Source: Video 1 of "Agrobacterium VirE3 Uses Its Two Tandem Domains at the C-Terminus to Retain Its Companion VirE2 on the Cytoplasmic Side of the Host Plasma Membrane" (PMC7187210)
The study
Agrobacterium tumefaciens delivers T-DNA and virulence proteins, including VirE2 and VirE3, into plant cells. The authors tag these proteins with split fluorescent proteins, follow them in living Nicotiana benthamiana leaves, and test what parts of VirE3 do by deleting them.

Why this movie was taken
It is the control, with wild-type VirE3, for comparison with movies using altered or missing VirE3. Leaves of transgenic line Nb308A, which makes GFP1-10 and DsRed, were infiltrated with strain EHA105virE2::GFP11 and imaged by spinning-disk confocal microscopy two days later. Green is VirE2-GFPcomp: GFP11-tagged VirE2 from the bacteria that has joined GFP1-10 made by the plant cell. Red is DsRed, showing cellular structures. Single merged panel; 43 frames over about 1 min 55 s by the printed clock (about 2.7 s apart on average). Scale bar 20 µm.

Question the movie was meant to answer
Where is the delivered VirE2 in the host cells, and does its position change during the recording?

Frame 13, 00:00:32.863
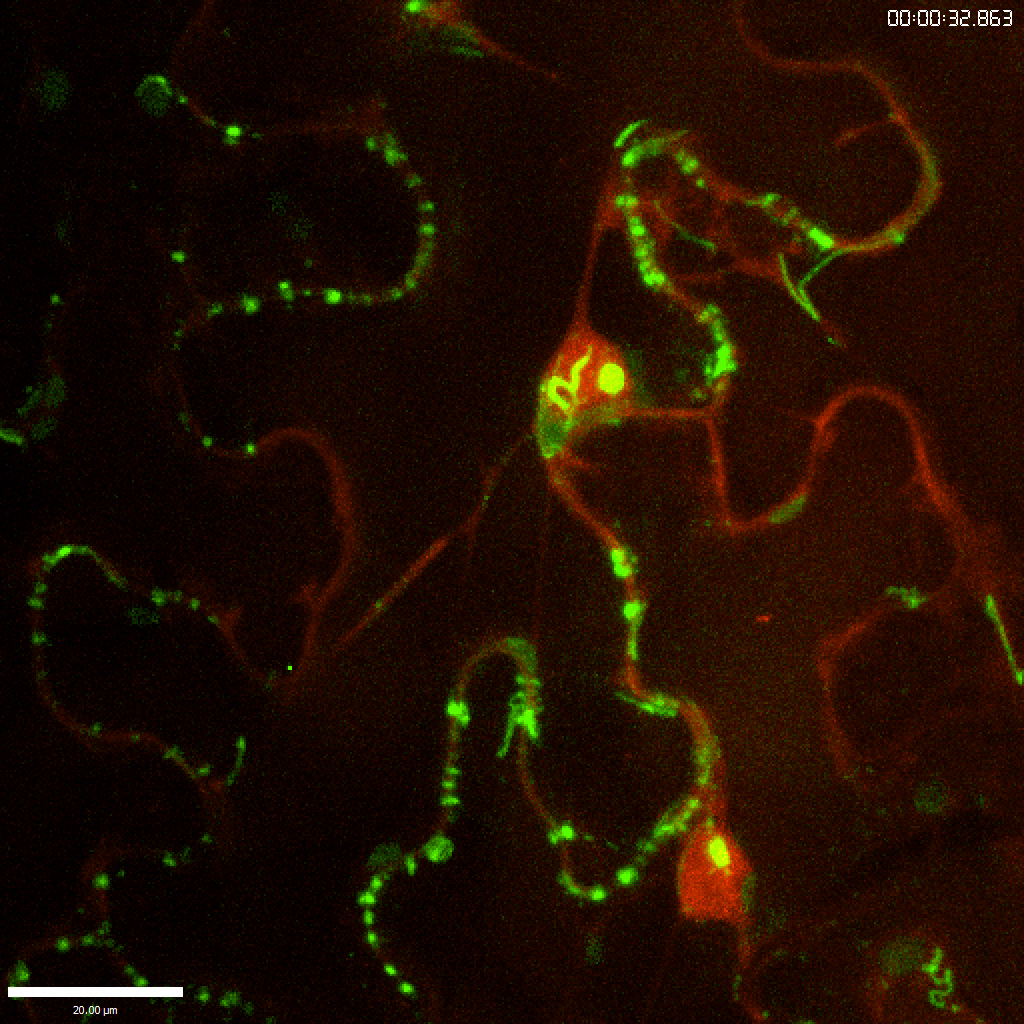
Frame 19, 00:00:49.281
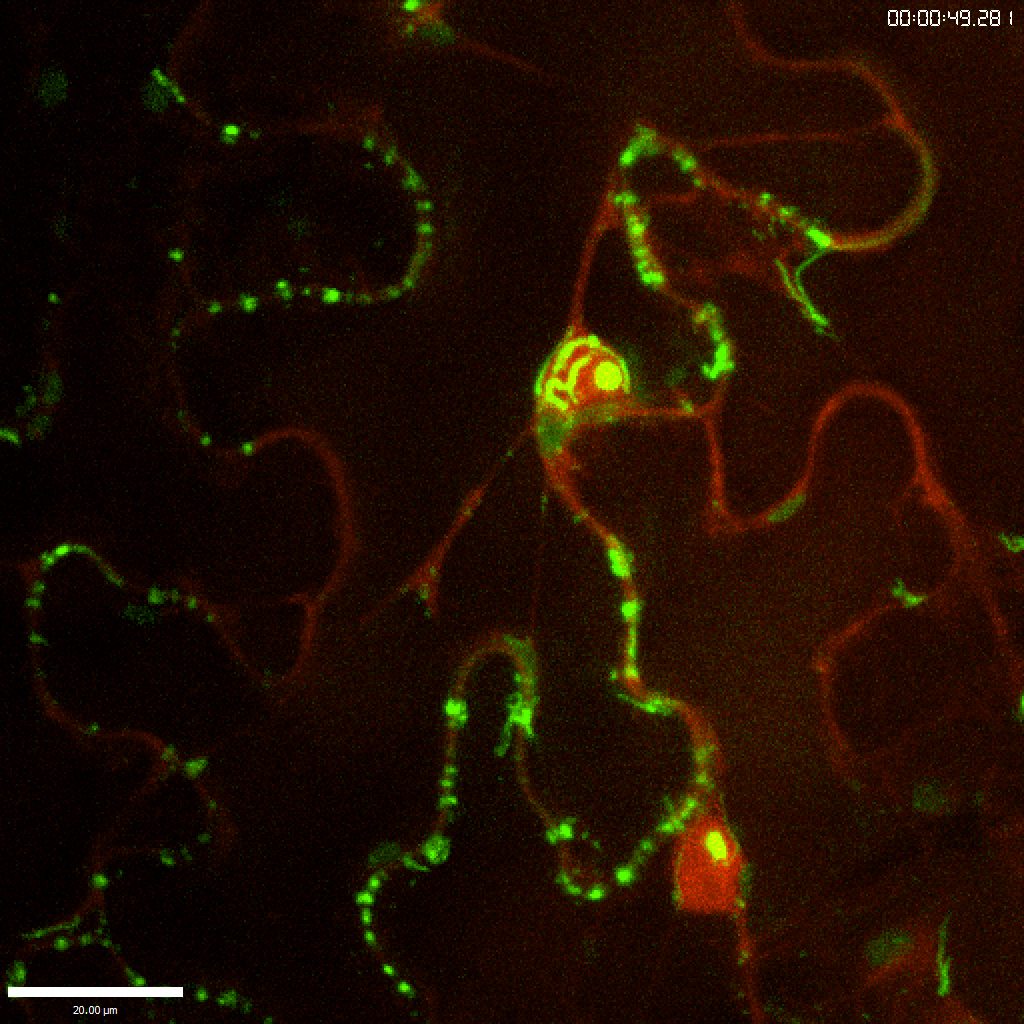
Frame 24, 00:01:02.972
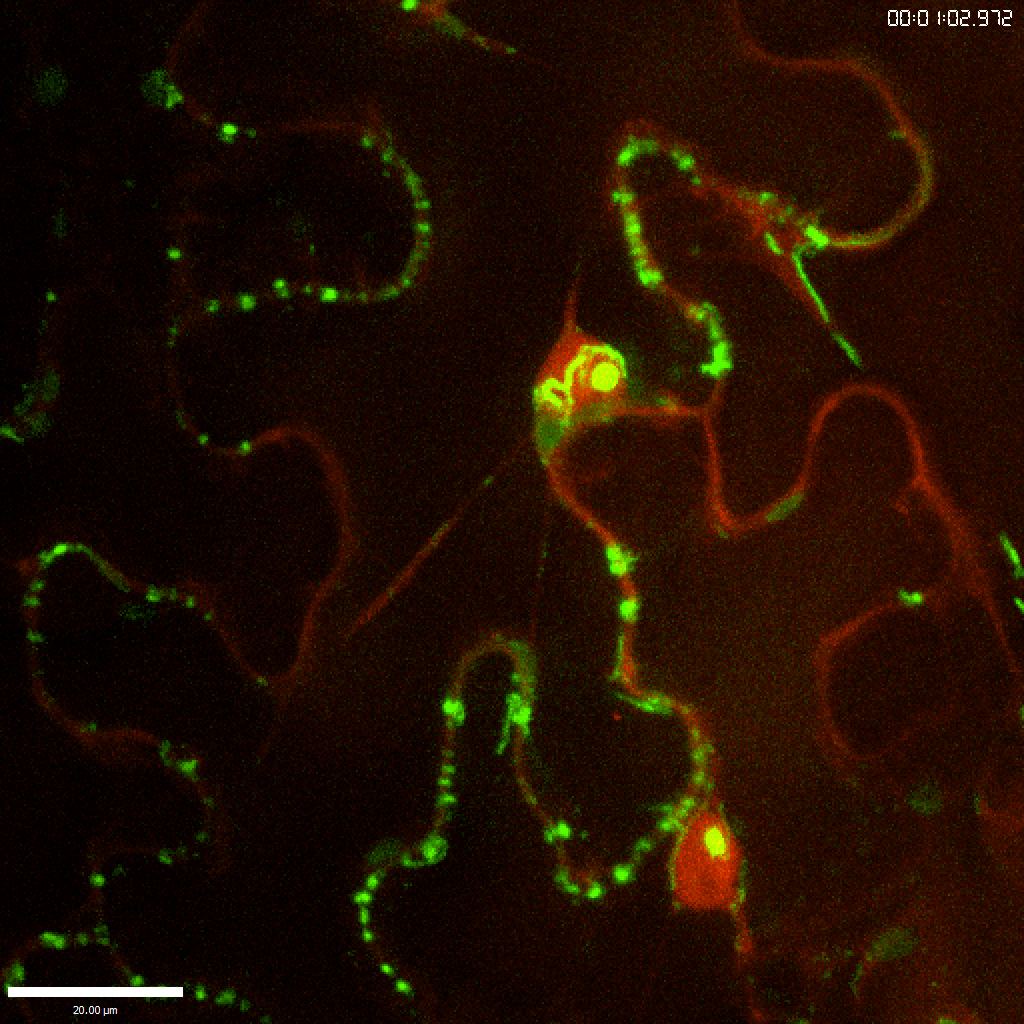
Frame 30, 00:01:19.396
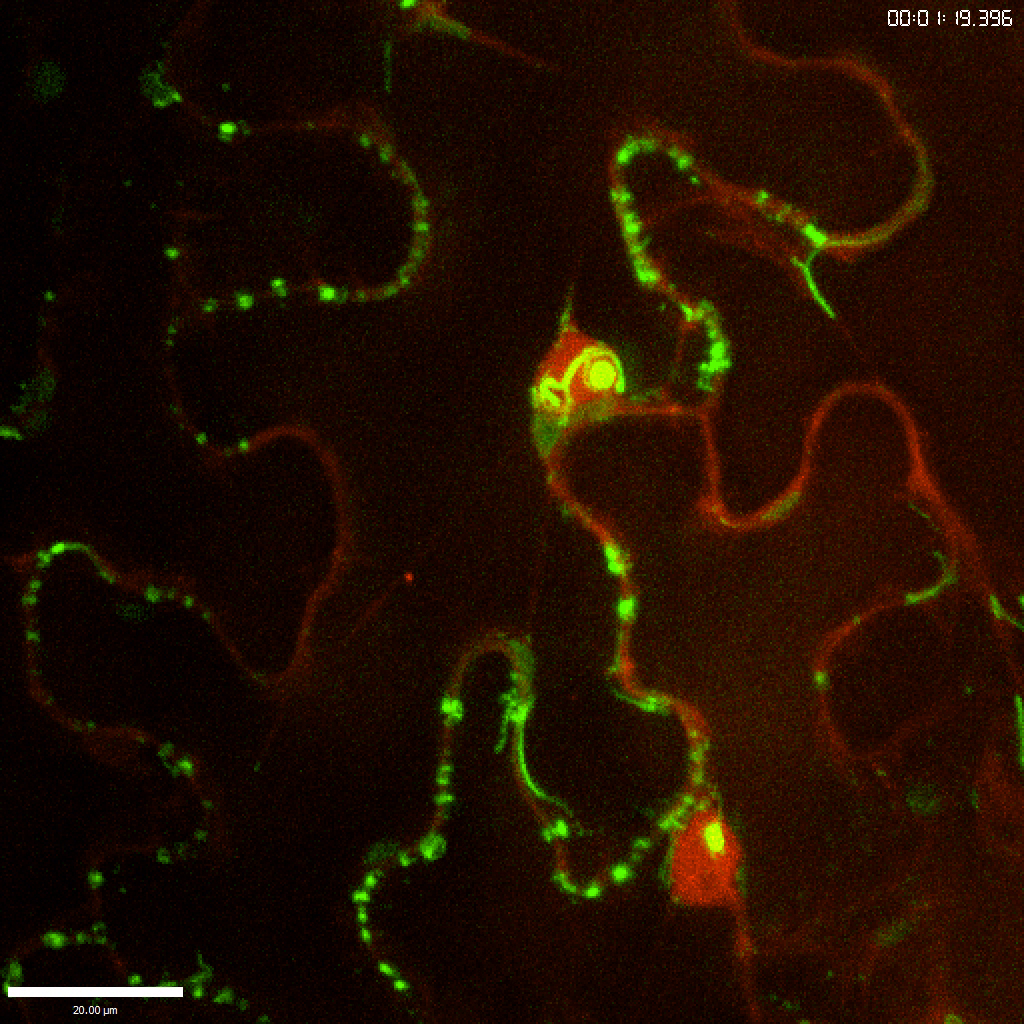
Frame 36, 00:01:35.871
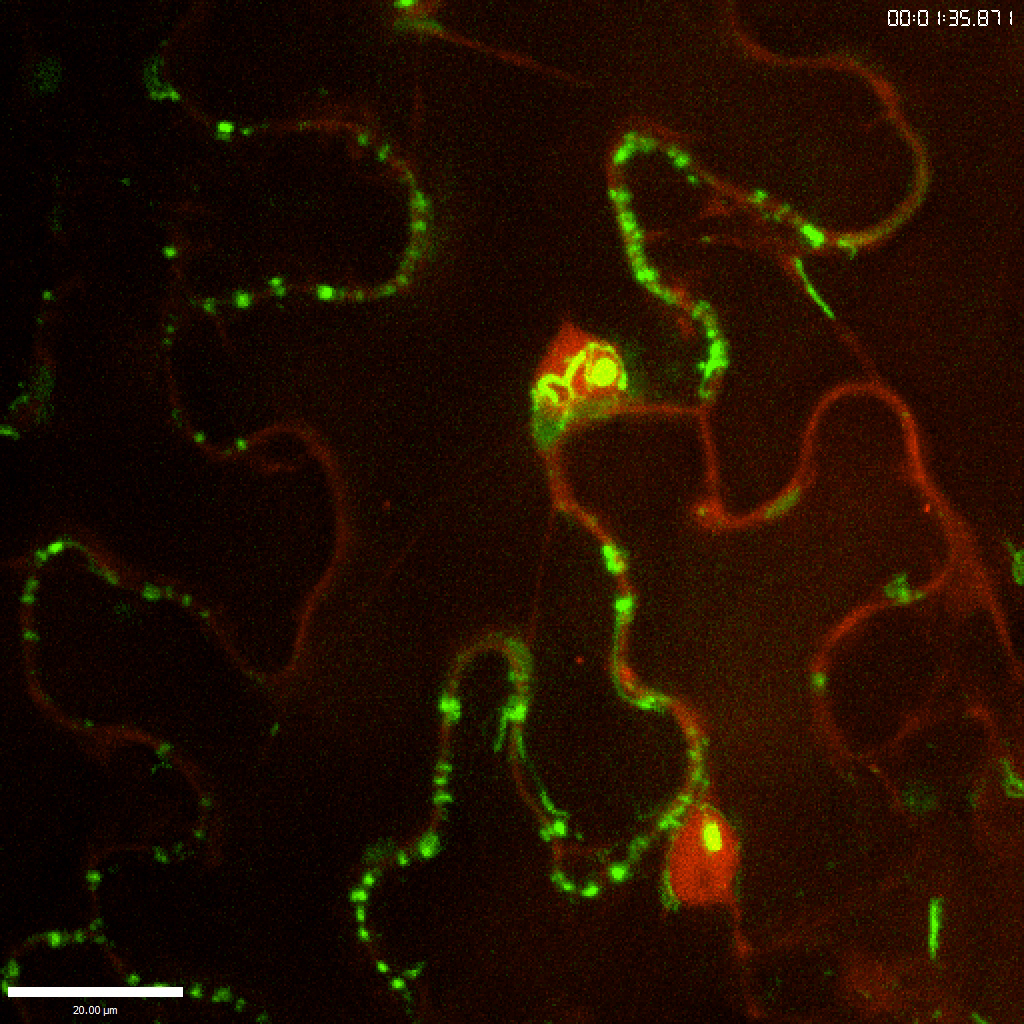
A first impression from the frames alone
An arriving VirE2 filament is captured at the nucleus and remodelled from a rim-hugging arc into a loop around the compact body. Seen: the filament runs down the strand at 38-44 s, follows the nuclear rim as an arc at 49 s, and by about 1:03 much of it forms a tighter loop over the compact body that lasts to at least 1:36. A second filament lies on the shoulder only from about 1:08 to 1:17. Inference: some filaments are caught (by envelope-linked actin, perinuclear ER, pore or importin contacts, or VirE2 already there) while others slip past. Entry across the envelope is not shown. The change from rim arc to inner loop would be unusual if it were threading through the envelope, but a filament sliding over the top of a domed nucleus would look the same.

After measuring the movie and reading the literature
Bacterial protein filament stops at plant nucleus edge
In one plant cell, a moving thread of bacterial VirE2 protein ran down a strand of cytoplasm and spread along the edge of the nucleus, where about half of its signal stayed for most of the next minute; the movie cannot show whether any of it went inside.

Two tests that "capture and remodelling" needs are missing. The side of the nuclear envelope cannot be read from one plane without an envelope marker, and stalling at nuclei was not counted against stalling elsewhere. The count is also small: of four filament contacts with this one nucleus, one was clearly retained, two left and one is unresolved (opening sheets).

The arrival itself is real. VirE2, a DNA-coating protein that Agrobacterium puts into plant cells, forms bright threads. One gathers at the tip of the upper lobe, runs down the strand at about 3 µm/s (by eye) and reaches the nucleus at 44-49 s. Green excess moves in order: tip 49k, strand 99k, nucleus 210k, with the strand almost empty at frame 19. So the arc was delivered, not simply brought into focus.

About half stayed. The right half of the nuclear region rose from 3k to 105k and read 83-135k to frame 36, about 47 s; the left half fell to 6k by frame 22. Green coverage around the compact body went from 0-6 degrees at frames 15-17 to 246-318 at frames 23-36.

The first reader's wording needs correcting. The outer arc does not shrink onto the body: at upper right it stays about 2.3 µm from the body's centre. From frame 23 a fainter segment appears left of the body and moves inward by about 1 µm. Both then coexist. Nor is the arc fixed: its right end faded at frames 25-26 and returned at 27, as a second thread visited. After frame 36 the body shrinks, so late shapes are unsafe.

The simplest account, which is inference, is known transport plus geometry. VirE2 is reported to travel to the nucleus along ER and actin, on the ER face continuous with the outer nuclear membrane. A flexible thread reaching a dome would bend round its edge and look internal where it crosses above or below. The arc lies on the DsRed edge at upper right to frame 34, which fits; at the top it lies up to 0.9 µm inside, which does not settle the matter, because DsRed fills nucleus and cytoplasm alike.

Neither of the two other movies repeats the sequence; one nucleus shows brief rim segments. The parts of the source paper read, Figures 1 and 4 and the supplement text do not describe it. Four closely related papers could not be opened, so it may already have been shown. A fast z-stack with an envelope marker would settle the position.

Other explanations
1. Specific tethering at the envelope (importin, nucleoporin, VirE2 already there): about 12%. For: half the signal persists; a late short piece appears to join existing VirE2 at frames 40-43. Against: only 1 of 4 contacts clearly retained; filaments rest elsewhere too, by eye at a Y-shaped junction and in the lower lobe at about frames 27-34 (opening sheets; regional mean 25.0 at frame 21, 33.5 at 31, 28.1 at 35). No partner is labelled.

2. Threading into the nucleus: about 10%. For: inward movement of about 1 µm and the arc sections inside the red edge. Also, upper-right arc peaks average 173 at frames 22-26 and 149 at 30-34 while the inner segment appears, a weak match. Against: the right sector brightens over the same interval; no envelope marker, one plane, outer arc remains.

3. Loop already present, coming into focus: about 5% for frames 18-36 (arrival tracked, body area stable). Not excluded for 37-43.

4. Two or more filaments rather than one: an open sub-case of the above (about one third). Left and right arms appear together at 18-19 and only the right persists; 2.7 s sampling cannot decide.

5. Drift, splice or compression artefact: about 2%.

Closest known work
Nearest opened: PMC5824935, a review of the authors' finding that VirE2 moves in real time toward the nucleus along a DsRed-lit linear ER/actin structure, driven by myosin XI-K, on the cytosolic ER face continuous with the outer nuclear membrane. Same: transport to the nucleus in this system. Left as new: what one filament does on arrival (rim arc, partial stay, inner segment).

PMC8213393 (opened in part): says Li et al. 2014 saw VirE2-GFP filaments mainly in cytoplasm with a few in the nucleus, and Li et al. 2020 found very little nuclear VirE2 when VirD2 and T-strands were present. Differs: no dynamics at the nuclear surface.

Not readable here: PMC4282531, PMC5358350, PMC5362186, PMC7584991. The second and fourth are the likeliest places for this event to be already shown.

PMC7187210 (source, opened in part): see above.

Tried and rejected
Loop already there and coming into focus: rejected for frames 18-36, not for 37-43. Whole arc tightening into a loop: rejected, the upper-right radius stays near 2.3 µm. Compact body as a DsRed-excluding nucleolus: no support, red 196.8 inside and 195.4 beside it, though video colour compression limits this. Red-edge comparison left of the body failed: no usable edge. Whole-crop green in Movies 2 and 3 mostly declines with small fluctuations, too coarse to count captures. Late piece adding signal: not supported, nuclear excess falls from 101k to 45k at frames 39-43, with focus changing; its joining is judged by eye. Not run: stalling rate at nuclei versus elsewhere. Cannot be run here: envelope side and z position.

